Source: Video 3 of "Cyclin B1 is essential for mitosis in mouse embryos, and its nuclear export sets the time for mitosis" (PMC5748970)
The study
The authors culture and film preimplantation embryos from crosses of Cyclin B1 +/− mice in a multiwell glass chip, genotype each embryo afterwards by PCR, and test what Cyclin B1 and its location in the cell do in cell division.

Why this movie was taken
Entry to mitosis depends on mitotic kinases and also on the phosphatases that oppose them, such as PP2A. Here embryos are treated with 250 nM okadaic acid, a phosphatase inhibitor; null embryos were treated at the four-cell stage. Three embryos are shown, one per row: +/+ (top), −/− (middle) and −/− (bottom), as labelled. Left column: H2B-RFP, expressed from injected mRNA, showing chromatin (white); not every cell need be labelled. Right column: transmitted light. Spinning-disk confocal, 63× objective. The printed clock runs from 00:00 to 20:00, read as hours:minutes; frames are probably 10 min apart. The exact moment of drug addition and the scale are not given.

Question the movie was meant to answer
How does the chromatin of embryos with and without Cyclin B1 behave over time when phosphatases are inhibited?

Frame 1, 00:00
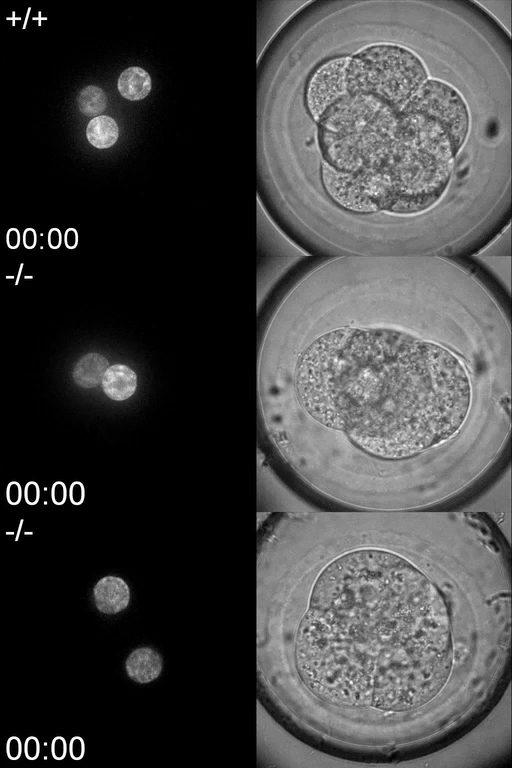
All three embryos are in interphase: each labelled nucleus is a smooth-edged sphere filled with decondensed, H2B-RFP-marked chromatin, with no condensed chromosomes or metaphase plate. The embryos are cleaving inside their zonae, dividing without growing, so the +/+ embryo's many small blastomeres (roughly eight) show it is further along than the null embryos, whose few, large, closely pressed cells fit the stated four-cell stage. Three nuclei are labelled in the +/+ embryo and two in each null, so the marker samples only some cells.

Normally, Cyclin B1 activates Cdk1, and the kinase phosphorylates proteins that condense chromatin, dismantle the nuclear envelope and build the spindle. PP2A-family phosphatases remove many of those phosphates, so a cell enters mitosis only when kinase outruns phosphatase. The null embryos probably reached this stage on Cyclin B1 supplied by the heterozygous mother's egg, then stalled as it ran out; their intact nuclei fit a stall before mitosis, though one frame cannot show arrest.

Okadaic acid weakens the opposing side. If residual kinases, such as Cdk1 or Cdk2 with Cyclin A2 or B2, suffice once phosphatases are inhibited, null chromatin should condense; if Cyclin B1 is indispensable, it should stay diffuse. The +/+ embryo shows what the drug does when Cyclin B1 is present.

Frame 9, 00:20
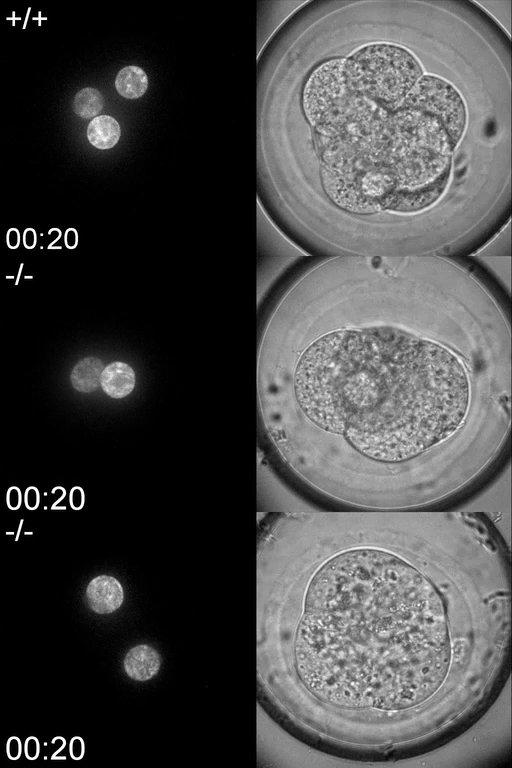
All three embryos stay in interphase over these 20 minutes. Every H2B-RFP-labelled nucleus keeps its smooth, round edge and its finely mottled, decondensed chromatin, and no blastomere divides. Both nuclei in the lower null embryo brighten together by about a quarter in a single 10-minute step, but their texture and outline hold, so a shift in focus is likelier than condensation.

If okadaic acid is already present, phosphatase inhibition has not yet tipped any labelled nucleus into visible mitotic entry, with or without Cyclin B1. That does not yet separate the genotypes. The drug must enter the cells and bind PP2A, and phosphates must then build up on mitotic substrates. Inhibition may also help kinases activate themselves, because PP2A opposes the phosphorylations that switch on Cdc25 and switch off Wee1, so an initial lag followed by a fairly abrupt change would be plausible. The unknown time of drug addition means this lag cannot be measured here.

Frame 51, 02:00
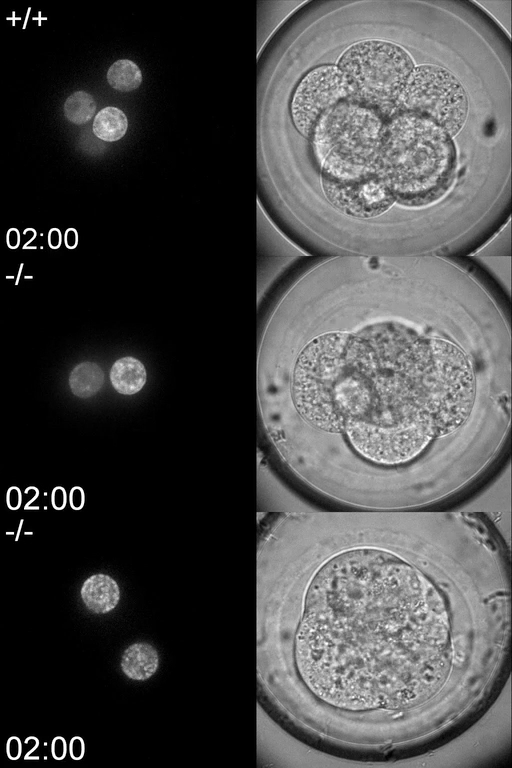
Blastomeres of the +/+ embryo and the middle null embryo are rounding up and loosening from their neighbours, while their chromatin stays in interphase. In the +/+ embryo, flattened contacts give way over roughly the first hour to bulging, sharply outlined cells. The middle null changes more slowly until four bulging cells can be told apart, supporting the four-cell stage. The lower null stays closely pressed.

This is not ordinary mitotic rounding, because the nuclei of the two rounding embryos remain smooth spheres with decondensed chromatin. Phosphatase inhibition is probably acting first on the cell surface: in other cells, okadaic acid reorganises the cytoskeleton and causes loss of cell-cell contact (PMC3721204). Cyclin B1 is evidently not required for this rounding, though some shift in embryo position or focus may sharpen the outlines.

In the lower null, whose surface has not responded, both nuclei become slightly more granular, their fine H2B-RFP contrast rising by about a third. That may be the first sign of compaction, or only focus.

The middle null's two labelled nuclei move apart as its cells separate. A faint fourth nucleus in the +/+ embryo probably moved toward focus; no blastomere visibly divides.

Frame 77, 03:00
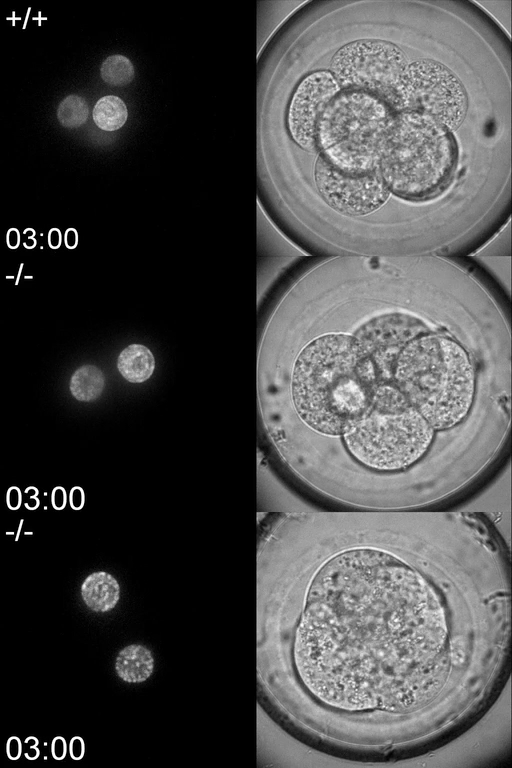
The lower null embryo is the first to compact its chromatin, without zygotic Cyclin B1. Both its labelled nuclei grow steadily more granular, their fine H2B-RFP contrast reaching nearly twice its starting value, with thread-like texture in one and bright foci in the other. A gradual change in two nuclei at once fits early, prophase-like compaction better than focus. Their outlines stay round and no separate chromosomes are visible, so this is not yet clear mitotic entry. In the middle null, one nucleus is only beginning to lose its even texture and the other is still smooth. The +/+ chromatin shows no condensation, so having Cyclin B1 has not given it a visible head start.

The middle null's blastomeres keep rounding and pulling apart. Gaps open where the four cells meet, mostly in the last half hour, one blastomere gains a sharp, complete outline, and the two labelled nuclei drift a little further apart with their cells. The +/+ blastomeres, already rounded, mainly shift against one another. Loss of adhesion or higher cortical tension still fits, again without Cyclin B1. The lower null stays compact, so rounding is not a precondition for compaction, and the surface response varies even between embryos of the same genotype.

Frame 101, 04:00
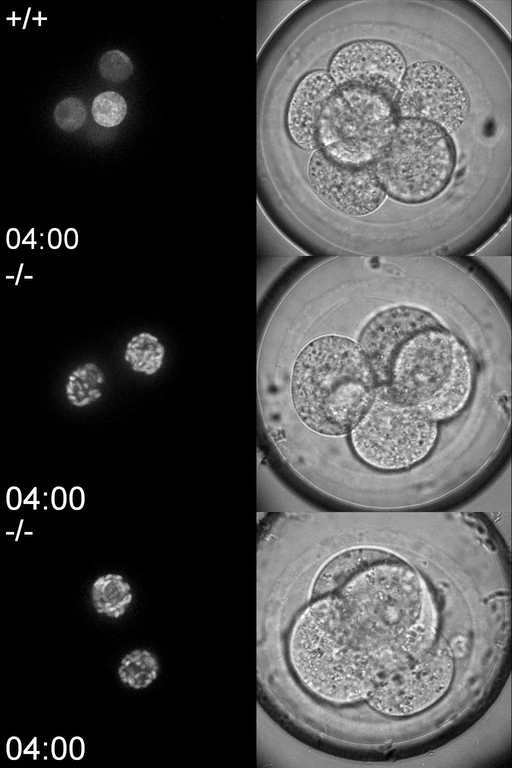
Both null embryos are now condensing their chromatin without zygotic Cyclin B1, as if entering prophase. The lower null's H2B-RFP foci and threads coarsen steadily into short, thick strands. In the middle null, one nucleus turns patchy from about 03:10 and holds distinct rods by 04:00, while the other starts about half an hour later, around 03:40-03:50, and has dark gaps and a bumpy edge by 04:00. Two nuclei in one embryo therefore run on separate schedules. The chromatin still fills a roughly spherical volume, with no metaphase plate, and the envelope is unlabelled, so its breakdown cannot be judged.

Residual kinase, perhaps Cyclin A2- or B2-bound Cdk, probably suffices once phosphatases are restrained, though okadaic acid could also promote condensation without full Cdk1 activation. The +/+ nuclei stay smooth; they may be earlier in the cell cycle, whereas stalled nulls may be waiting in G2. The lower null's blastomeres now round up too, so its surface response was delayed rather than absent.

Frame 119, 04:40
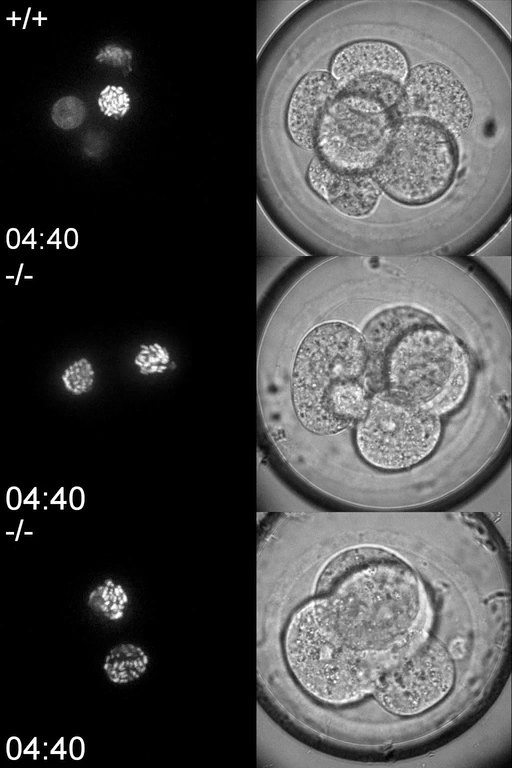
The +/+ embryo now enters mitosis too, and chromosomes in both null embryos become individualised without zygotic Cyclin B1. In the +/+ embryo, the brightest nucleus turns mottled by 04:10-04:20 and resolves into short rods by 04:40. A second goes from slight mottling to a ragged cluster by 04:30, while a third stays smooth, so entry is not synchronous even with Cyclin B1.

In the middle null, one nucleus keeps a rounded boundary until 04:20, then its chromosomes draw into a tighter, uneven cluster by 04:30. One in the lower null follows by 04:40. This collapse probably reflects nuclear envelope breakdown, though the envelope is unlabelled. The +/+ embryo therefore condensed later but reached its first collapse at the same time. From first coarsening to collapse took about 20 minutes in that +/+ nucleus, about 50 minutes in the middle null's and about two hours in the lower null's. Cyclin B1 may speed passage through prophase; in human cells, nuclear envelope breakdown is the final barrier when cyclin B is missing (PMC7265243). Differences in stage and drug exposure could also contribute.

The other lower-null nucleus still holds separate rods in a round volume. No chromosomes have aligned into a clear metaphase plate, and none have separated.

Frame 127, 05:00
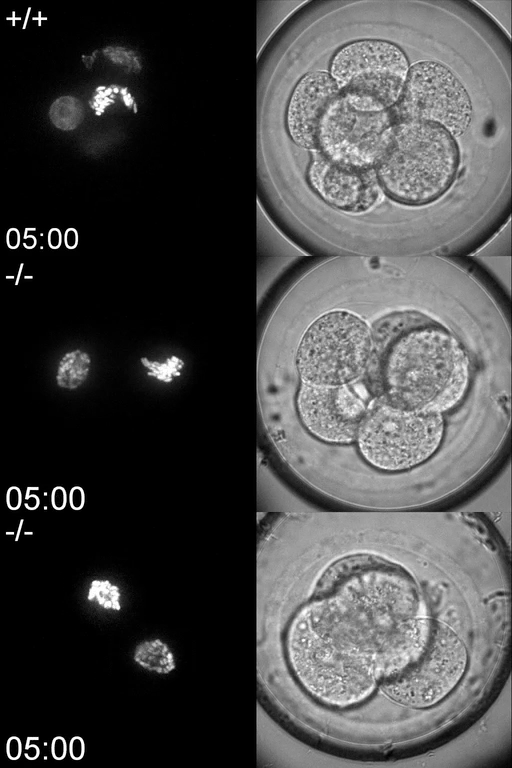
Chromosomes of both genotypes now gather and change shape as cells move deeper into mitosis, so Cyclin B1 is not needed for this step when phosphatases are inhibited. In the middle null, one set packs into a short bar by 04:50, then bends into an uneven curve by 05:00. The lower null's more advanced set tightens into a compact clump, and its neighbour loses its rounded outline between 04:50 and 05:00, probably at envelope breakdown. The brightest +/+ set clumps, then opens into an arc, while the second spreads into a ragged band and the third nucleus remains smooth.

Spindle microtubules may be moving these chromosomes, but no stable plate forms. PP2A normally helps stabilise kinetochore attachments, so its inhibition could hinder alignment.

Blastomeres of both genotypes also deform as if trying to cleave. A middle-null blastomere elongates by 04:50, then acquires a notch and an apparent dividing boundary by 05:00. The dimmer chromosome set overlies this cell and lies wholly within one of its two lobes, so the furrow forms without any segregation. A +/+ blastomere with no clearly focused label is likewise creased into two lobes by 04:50. Premature cortical contraction is probable in both, with or without Cyclin B1.

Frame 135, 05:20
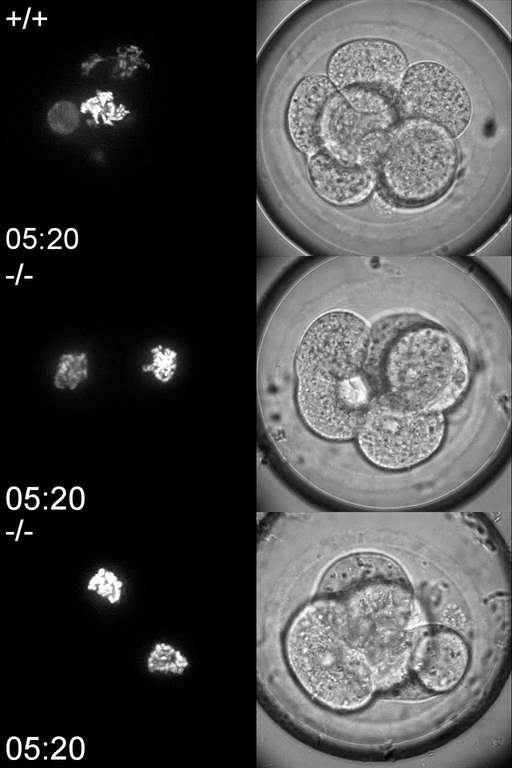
Chromosomes of both genotypes keep rearranging without settling into a plate, as if mitosis has begun but cannot organise itself. The brightest +/+ set goes from an arc to two loose groups by 05:10, then to a jumble of rods; since the groups rejoin, this was not anaphase. The second +/+ set breaks into uneven clusters, while the third nucleus stays largely smooth. In the middle null, the curved set gathers into a rounded clump with a few stragglers and its neighbour becomes ragged; the lower null's sets thicken into coarse clumps. Unstable kinetochore attachments could explain this, but hypercondensation may contribute.

The cell cortex is also unstable. The middle null's apparent dividing boundary fades, leaving one elongated outline around its single chromosome set, so the furrow regressed rather than completing cleavage. The +/+ blastomere that was creased into two lobes also has a single outline again by 05:10. In the lower null, a smaller rounded lobe bulges from one blastomere, and a small protrusion appears in the +/+ embryo. Excess actomyosin contractility probably drives these transient furrows and blebs, with or without Cyclin B1.

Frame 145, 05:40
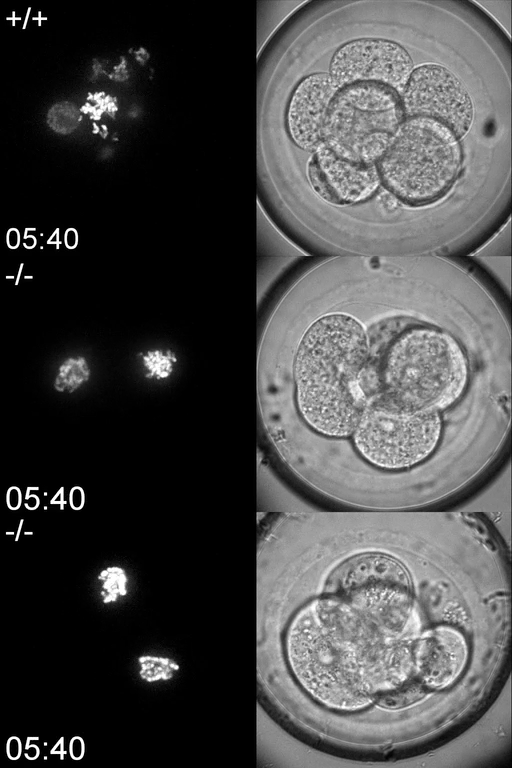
The +/+ chromosomes are now scattering, while the null sets stay together, so mitosis remains disorganised in both genotypes but takes different forms. In the +/+ embryo, several chromosomes leave the brightest set and lie apart from it by 05:40, and the second set breaks into more widely spaced clusters. The pieces are unequal and irregular, which argues against anaphase; unstable kinetochore attachments or uncoordinated spindle forces are likelier. The third +/+ nucleus looks grainier, perhaps the start of compaction, but stays round.

The lower null's chromosomes rearrange within their clumps: one set curves, and the other develops a bright rim around a dimmer interior. The middle null's sets barely change. Cyclin B1 might supply the extra kinase activity that drives chromosome movement, but few cells are labelled and their stages differ.

Dark granules gather in the lower null's uppermost blastomere and along one edge of a +/+ blastomere, probably because the cytoskeleton is redistributing organelles in both genotypes. The middle null's elongated blastomere stays undivided, supporting failed or only apparent cleavage.

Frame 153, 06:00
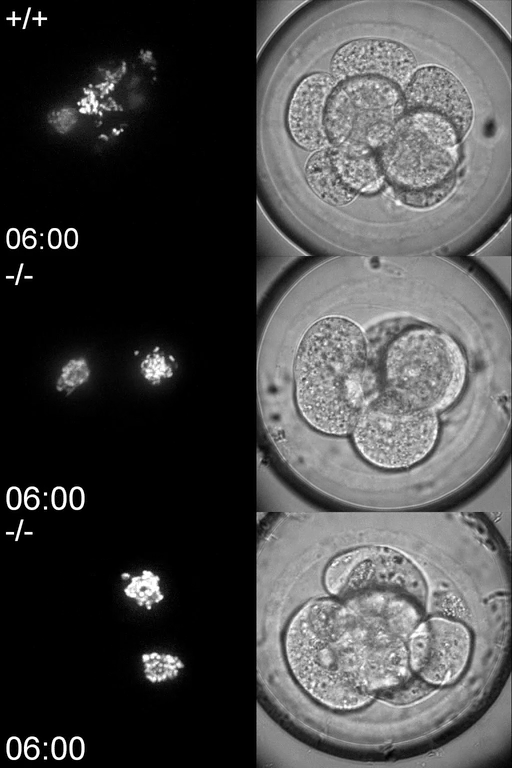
The third labelled +/+ nucleus now appears to enter mitosis, while chromosomes in the other cells disperse or rearrange without segregating. Its chromatin coarsens while it keeps a round outline at 05:50, then contracts into a smaller, uneven cluster by 06:00, probably at envelope breakdown. Smooth at 05:30, it took only about half an hour. The brightest +/+ set stretches into a loose, irregular trail of chromosomes, with no paired groups to suggest anaphase. The trail runs into the second set, which lies over a neighbouring blastomere, so overlapping cells exaggerate its length.

In the lower null, one set opens from a compact clump at 05:50 into a rosette around a dim centre, with one chromosome outside it. Microtubules could be arranging chromosomes around a spindle or a single pole even without Cyclin B1, but tubulin is unlabelled. A few chromosomes also detach in the middle null, so the genotype difference in scattering suggested at 05:40 looks weaker.

The lower null's uppermost blastomere pushes out a clear lobe while its granules stay crowded alongside, and +/+ blastomeres show extra lobes. Cortical contraction is probably separating cytoplasm from organelles; without chromosome segregation, this is not evidence of normal cleavage.

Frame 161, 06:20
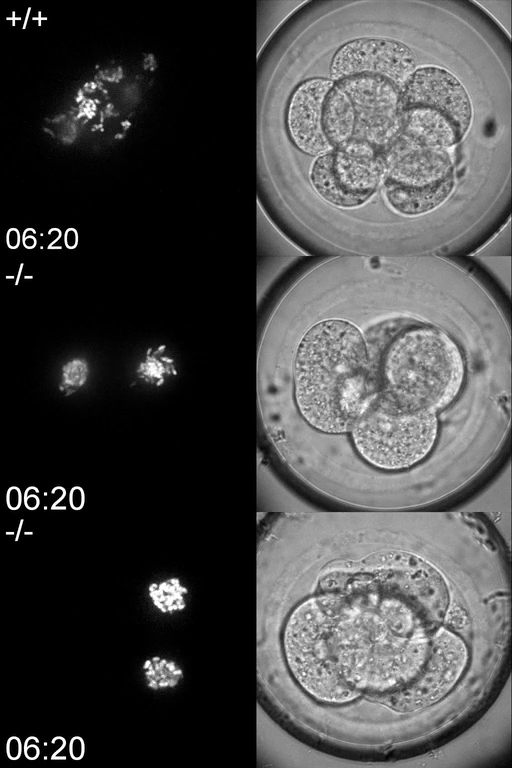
Chromosomes in both genotypes keep rearranging without alignment or anaphase, and scattering is no longer confined to the +/+ embryo. The last +/+ set to condense loses its compact shape by 06:10 and straggles into thin, uneven strands by 06:20, while the brightest set stays loose and fragmented. In the middle null, one set bristles with rods by 06:10, several of which project outward by 06:20; its neighbour stays compact. Microtubule motors may be pushing the arms outward from a disorganised spindle, so Cyclin B1 is probably not required for such movement.

The lower null's rosette closes into a compact cluster of short rods and its outlying chromosome is no longer separate, so that ring was transient, or was seen from a favourable angle. Its other set rounds up.

The lower null's cortex remains restless: the uppermost blastomere's clear lobe broadens into a low blister, and the rounded lobe at the side flattens and loses its outline. This fits reversible blebbing better than cleavage, though cell rotation may contribute.

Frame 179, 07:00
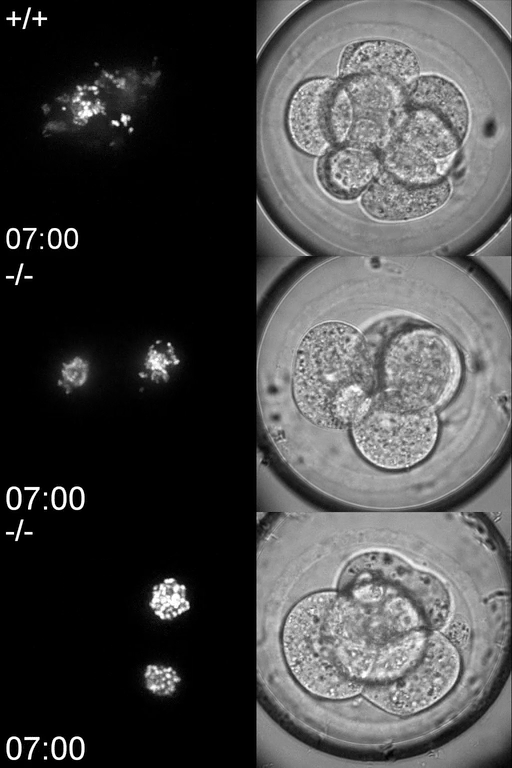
Chromosomes of both genotypes stay condensed without anaphase or return to interphase, so mitotic exit appears blocked with or without Cyclin B1. Exit normally requires PP2A and related phosphatases to remove mitotic phosphates, which okadaic acid should hinder.

The lower null's chromosomes now look like short, separate beads rather than rods. Its brighter set loosens at 06:30, then re-rounds into a beaded ball by 07:00. Prolonged condensation is probably shortening the arms, though rods viewed end-on would look similar. In the middle null, the rods projecting from one set give way to a looser, dotted cluster, while its compact neighbour frays at the edge. The +/+ chromosomes stay most dispersed, shifting every 10 minutes, perhaps because residual spindle forces act on them.

The lower null's uppermost blastomere re-rounds from a low blister into a dome by 06:40, and its granules spread into coarse clumps, supporting reversible cortical deformation. A crease crosses the central cell mass, but no chromosome segregation accompanies it.

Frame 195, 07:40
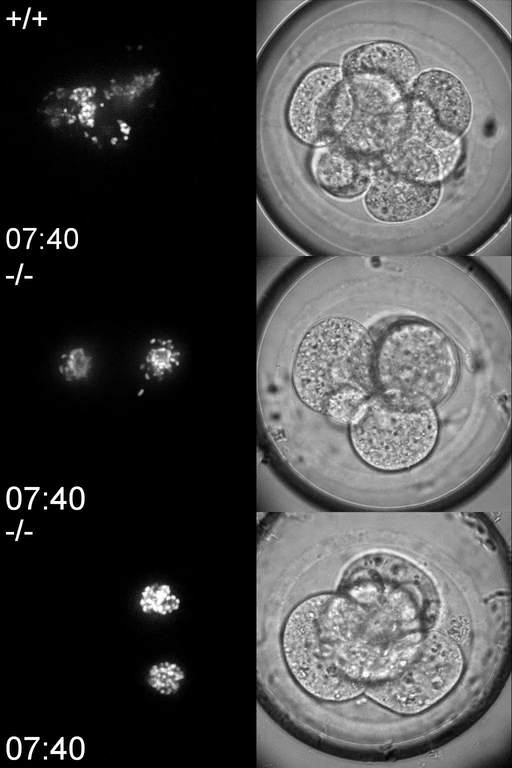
Chromosomes remain condensed and unsegregated in both genotypes, so the mitotic block holds, but individual sets are still being reshaped. In the middle null, one set changes from a loose cluster into a bright core surrounded by separate, short chromosomes. One of these, seen only faintly at 07:00, comes into focus by 07:20 and moves slightly outward, to rather more than one interphase-nucleus diameter from the core at 07:40. Its neighbour opens into a ring around a dim centre by about 07:20, with loose pieces along one side. Microtubules may be pushing chromosomes outward around a disorganised or single-poled spindle; loss of stable kinetochore attachment is another possibility, and neither would require Cyclin B1.

The lower null's brighter set gradually flattens from a beaded ball into a smaller, uneven cluster, while the other set stays round and beaded. Rotation could explain some of this flattening. The +/+ chromosomes remain the most scattered, with a faint pair lying apart by 07:30, too few to suggest anaphase.

The cell surface also keeps deforming: one inner +/+ blastomere loses its single rounded outline for several lobes. Without chromosome segregation, cortical contraction or fragmentation is likelier than cleavage.

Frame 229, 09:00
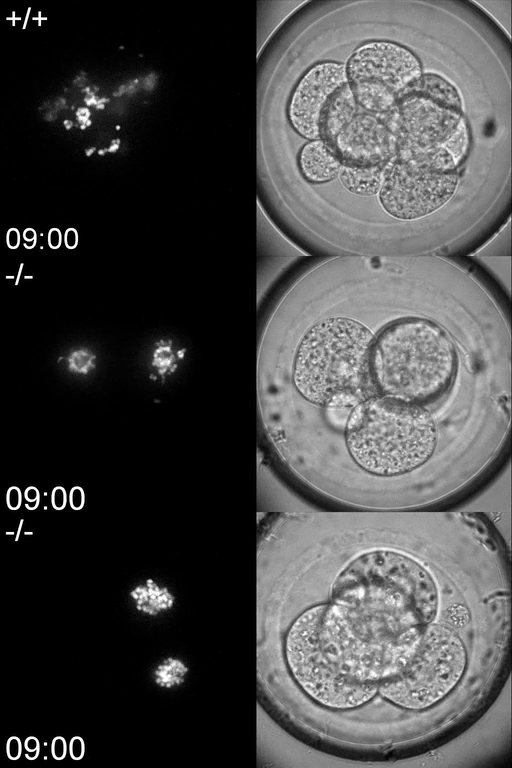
Chromosomes of both genotypes remain unsegregated after more than four hours, so the mitotic block persists without Cyclin B1, but they are still being rearranged. In the middle null embryo, one set keeps its ring, whose dim centre becomes clearer by 08:40-09:00, so this arrangement has lasted over an hour. Its neighbour has a ring-like core, its outlying chromosomes gather more to one side, and its lone outlier settles about 1.3 interphase-nucleus diameters away. In the +/+ embryo, separate rods merge into lumpy masses: part of the brightest set draws into a small ring by about 08:30, nearby stray chromosomes line up in a short chain, and a few tiny hollow spots appear. Microtubules could hold chromosomes around a single pole or collapsed spindle, though clumped, hypercondensed chromosomes might also form rings. The lower null's brighter set spreads sideways into a ragged oval, not two groups.

The +/+ cortex is fragmenting more clearly: a clear lobe swells from one blastomere from about 07:40-08:00, fills with granules by 08:40 and rounds into a small, cell-like body by 09:00. Contraction probably squeezed cytoplasm into it; no labelled chromosome segregation marks this as normal cleavage.

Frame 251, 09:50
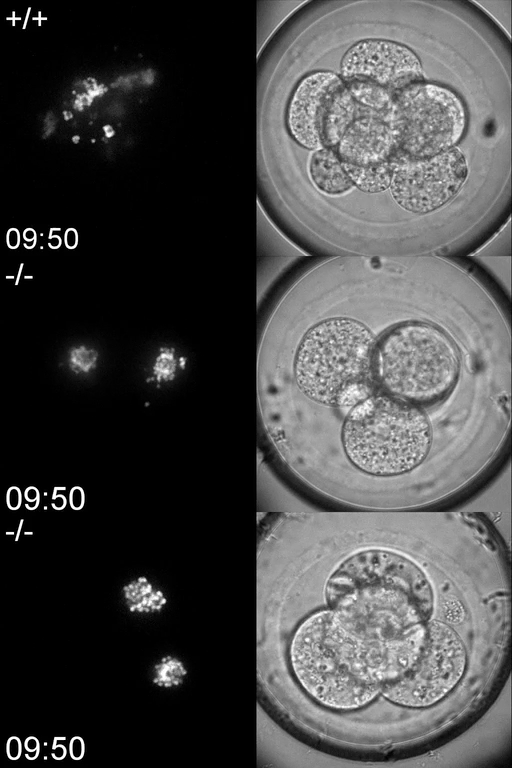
Chromosomes of both genotypes stay unsegregated, so the block continues and only their local arrangement changes. In the +/+ embryo, the small ring seen at 09:00 loosens by 09:20-09:30, and its chromosomes merge into an irregular cluster with their neighbours. The nearby chain breaks up, leaving one bright, knotted clump and a few isolated dots by 09:40. The middle null's ring loses definition more slowly: its dim centre is still visible at 09:40 and is filling by 09:50, after more than two hours, while its neighbour keeps a core with outliers. A ring that lasts this long keeps a weak single-poled spindle possible in the null, whereas the brief +/+ ring fits changing microtubule attachments or passive clumping; rotation could also hide a ring's centre. The lower null's ragged oval draws into a rounder beaded mass with a short extension, without splitting.

The small +/+ cell-like body persists beside the larger blastomeres, becoming darker and more granular as neighbouring cells shift. It was therefore not a blister that quickly retracts, but whether it has fully pinched off is unclear.

